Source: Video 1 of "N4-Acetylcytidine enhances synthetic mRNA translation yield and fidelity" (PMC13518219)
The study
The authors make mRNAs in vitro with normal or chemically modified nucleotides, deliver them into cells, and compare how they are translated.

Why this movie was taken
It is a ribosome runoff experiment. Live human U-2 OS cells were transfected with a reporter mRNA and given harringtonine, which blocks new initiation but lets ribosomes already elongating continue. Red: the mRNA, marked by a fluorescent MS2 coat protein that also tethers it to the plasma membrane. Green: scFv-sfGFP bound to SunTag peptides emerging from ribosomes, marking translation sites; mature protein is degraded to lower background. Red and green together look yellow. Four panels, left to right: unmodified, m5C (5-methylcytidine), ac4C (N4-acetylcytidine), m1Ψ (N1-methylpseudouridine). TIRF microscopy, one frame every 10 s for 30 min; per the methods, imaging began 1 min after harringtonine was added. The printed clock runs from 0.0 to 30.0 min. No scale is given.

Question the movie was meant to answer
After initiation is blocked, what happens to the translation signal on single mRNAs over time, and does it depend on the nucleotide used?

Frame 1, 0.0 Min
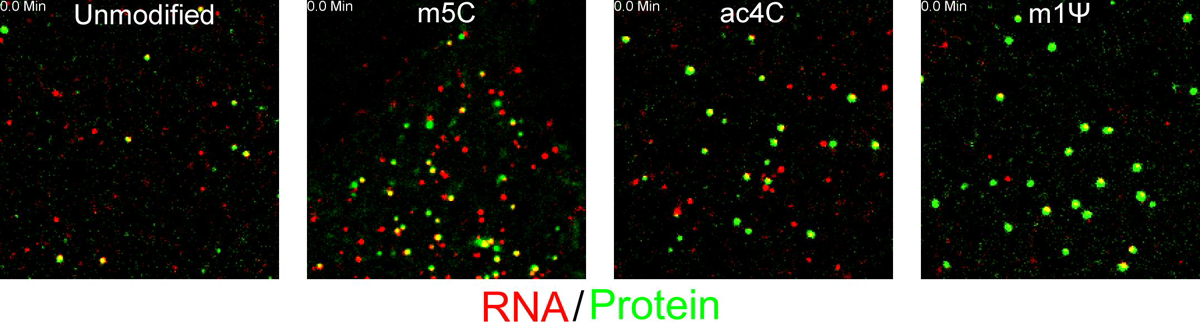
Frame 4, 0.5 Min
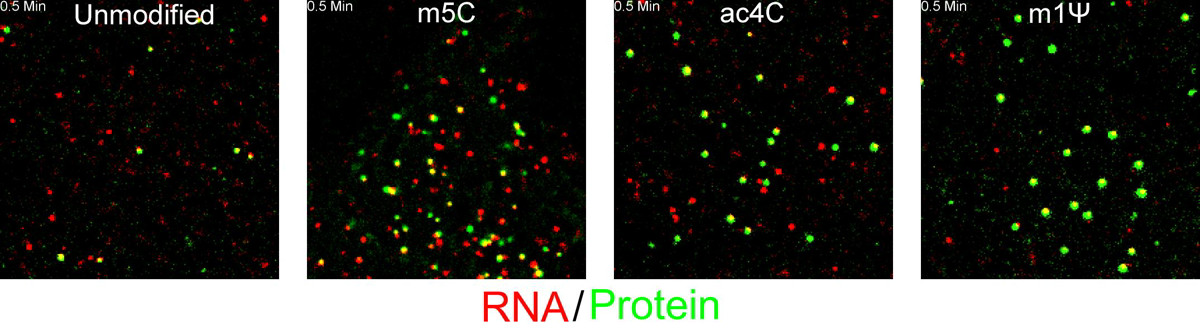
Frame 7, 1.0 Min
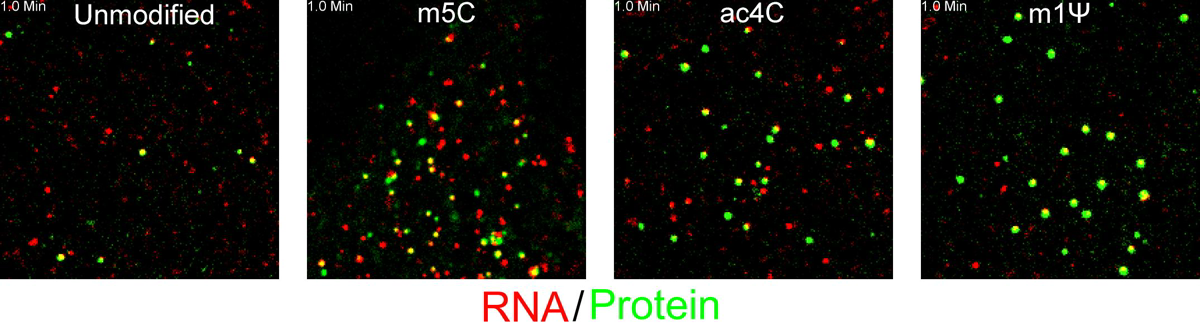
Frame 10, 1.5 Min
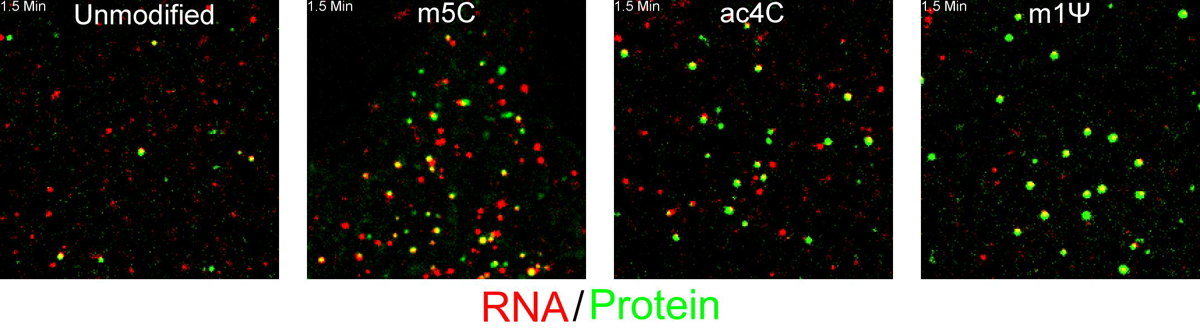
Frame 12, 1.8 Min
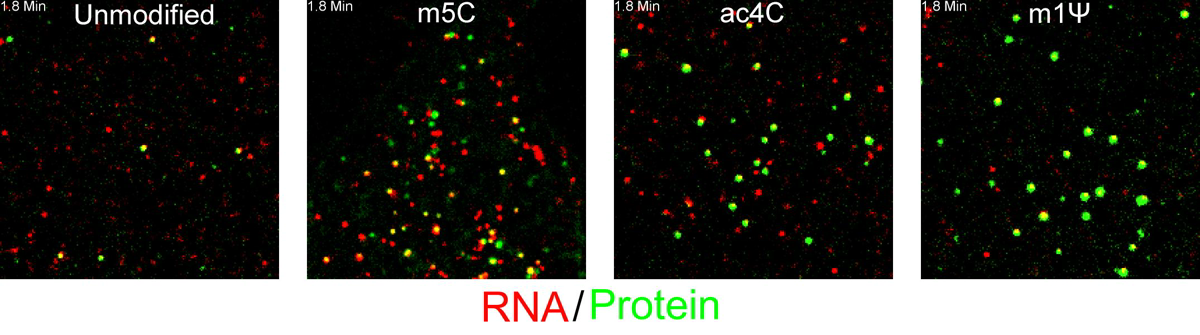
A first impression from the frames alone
M1Ψ polysomes show a long flat phase before clearance begins, rather than a slower version of the same decay. Seen: summed SunTag on m1Ψ mRNAs stays near its start for about 7 min, falls to about three-quarters by 7.8 min and reaches about 60% at 13.3 min. Unmodified and m5C are already falling by 2-3 min. Known: a polysome with evenly spread ribosomes should start losing chains soon after initiation stops, apart from compensation by epitopes still emerging. Inference: a plateau followed by decline hints at little termination early on, for example queues held by a slow downstream site, or at release balanced by newly exposed epitopes or late drug action. Those models differ from uniformly slow elongation. Clipped display of bright spots could hide early loss.

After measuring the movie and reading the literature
Slow m1Ψ clearance has an ordinary shoulder
In the one m1Ψ cell of this movie the summed translation signal fades little for about six minutes after initiation is blocked, but uniformly slow ribosomes carrying a tag at the start of the protein would do the same on an overexposed display, so the shape does not show ribosome queues, although it cannot rule them out.

When initiation is blocked, an mRNA clears as its ribosomes reach the stop codon. The first reader saw m1Ψ mRNAs hold their signal for about seven minutes and proposed queues, slow termination or late drug action rather than uniformly slower movement.

Two limits come first. There is one m1Ψ cell in this movie, with 20-22 starting spots, and resampling the image leaves the time to 10% loss anywhere from 1.0 to 11.1 min. And a simulated serial queue gives nearly the same curve shape as slow elongation, so this movie cannot decide between them.

What is seen is a sloping shoulder. m1Ψ display signal is 0.91 of its start at 6 min, 0.75 at 8 and 0.59 at 13.3; unmodified and m5C are near 0.6 by 3 min. The display is clipped in 43% of bright m1Ψ pixels. Starting spots alone fall to about 0.74-0.80 by 6 min, although broken tracks exaggerate this. Fifteen of 20 starting spots were still followed at 7 min, and these had kept about 0.89 of their area.

The shoulder needs no special mechanism. The SunTag is at the amino terminus, so chains lost at the stop codon are at first replaced by epitopes emerging upstream; slower ribosomes stretch this phase (inference). A slow model with spread in rates fits m1Ψ with no added lag. Passed through the same clipping it gives 0.92 at 6 min and 0.58 at 13.3. It misses the sharp drop at 8 min and underestimates the late tail. The shoulder as a fraction of the half-time is 0.43 for m1Ψ, 0.48 for unmodified, 0.53 for ac4C and 0.26 for m5C, but all ranges overlap: m1Ψ is not shown to differ in shape, nor shown to be identical. A fixed six-minute hold would have been visible and fits poorly.

In Video 3 the single m1Ψ control cell also clears slowly. Its clipped sums do favour a lag of 5.7 min, which speaks against my reading; but background fell from 64 to 22 under clipped peaks, and spot flanks fell to 0.68 by 6 min. The plateau is not established there.

The source paper reports the slow clearance, median 13.7 against 3.7 min; its figures could not be viewed. The three-stage SunTag runoff curve was described in 2016 (PMC4889334). Queues remain possible, given the reported ZNF598 data. The finding is an expected feature of the assay, with its cause untested here.

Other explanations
Serial queue behind a slow 3' site, or slow termination: about 20%, not separable from slow elongation here. For: more ZNF598 on m1Ψ, ribosome accumulation in a U-rich stretch of a different reporter and longer runoff after ZNF598 depletion, as reported in the paper; five of 22 starting tracks persist to 30 min. Against, weakly: the two parameter choices simulated with a faster transit (6 or 12 min) and a queue clear too soon, 0.19-0.33 at 13.3 min against 0.59 observed; other choices were not tried.
Fixed hold or late drug action: about 5%. Main movie against: simulated fixed hold drops to 0.15 at 13.3 min with lag 5.5-7.0; fitted lag is 0.0. For: Video 3 m1Ψ control clipped sums give lag 5.7 min and t90/t50 0.62, and there exponential plus lag (AIC -278) beats the lag-free slow model (-239). That result is confounded: local background fell from 64 to 22 grey levels by 6 min under clipped peaks, and flank signal falls to 0.79 at 3 min and 0.68 at 6. Flanks are themselves partly affected.
Clipping and spot replenishment as the main cause: about 10%. Four new tracks began between 1 and 7 min in the m1Ψ panel, two probable relinks; eight in Video 3 control, mostly interior.

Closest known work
Nearest: PMC4889334 (opened; Yan et al. 2016). Its Fig. S7 legend describes SunTag harringtonine runoff as a three-stage curve, linear only in the second stage, built from ribosome position and density. It also reports that a pause sequence delays runoff, with decay in bursts. Same: assay and curve shape. Differs: no m1Ψ. What is left as new is only that m1Ψ stretches the shoulder, which follows from the source paper's slow elongation.
PMC13090027 (opened): analytical correction for a finite SunTag during runoff. No m1Ψ.
PMC6816579 (opened): simulated runoff; warns about uncertain drug timing.
PMC12436648 (opened): SINAPs runoff on poly(A) stalls with ZNF598, survival curves.
PMC9303281 (opened): pausing on Ψ and m1Ψ luciferase mRNA in lysate; makes site pausing plausible.
PMC10764286 (search result only): m1Ψ frameshifting.

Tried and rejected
A check gave no output. A check is discarded: the crop included the white strip under the panels. Censored Gaussian intensities put m1Ψ at 1.06 at 6 min but jump by tens of percent between neighbouring times, so they support neither a plateau nor a decline. Clipped Video 3 sums (1.04 at 6 min) favour a plateau but are confounded by falling background. Video 3 siZNF598 m1Ψ fell to 0.75 at 4 min and rose to 0.97 at 7, with a changing count of about 10-15 spots, so it was not interpreted. Cohort curves are not true decay, because track breaks count as loss. AIC values assume one independent point per four frames and only rank models. My earlier claim that shape ratios show a scaled version of the same decay was narrowed after the bootstrap and queue simulations.

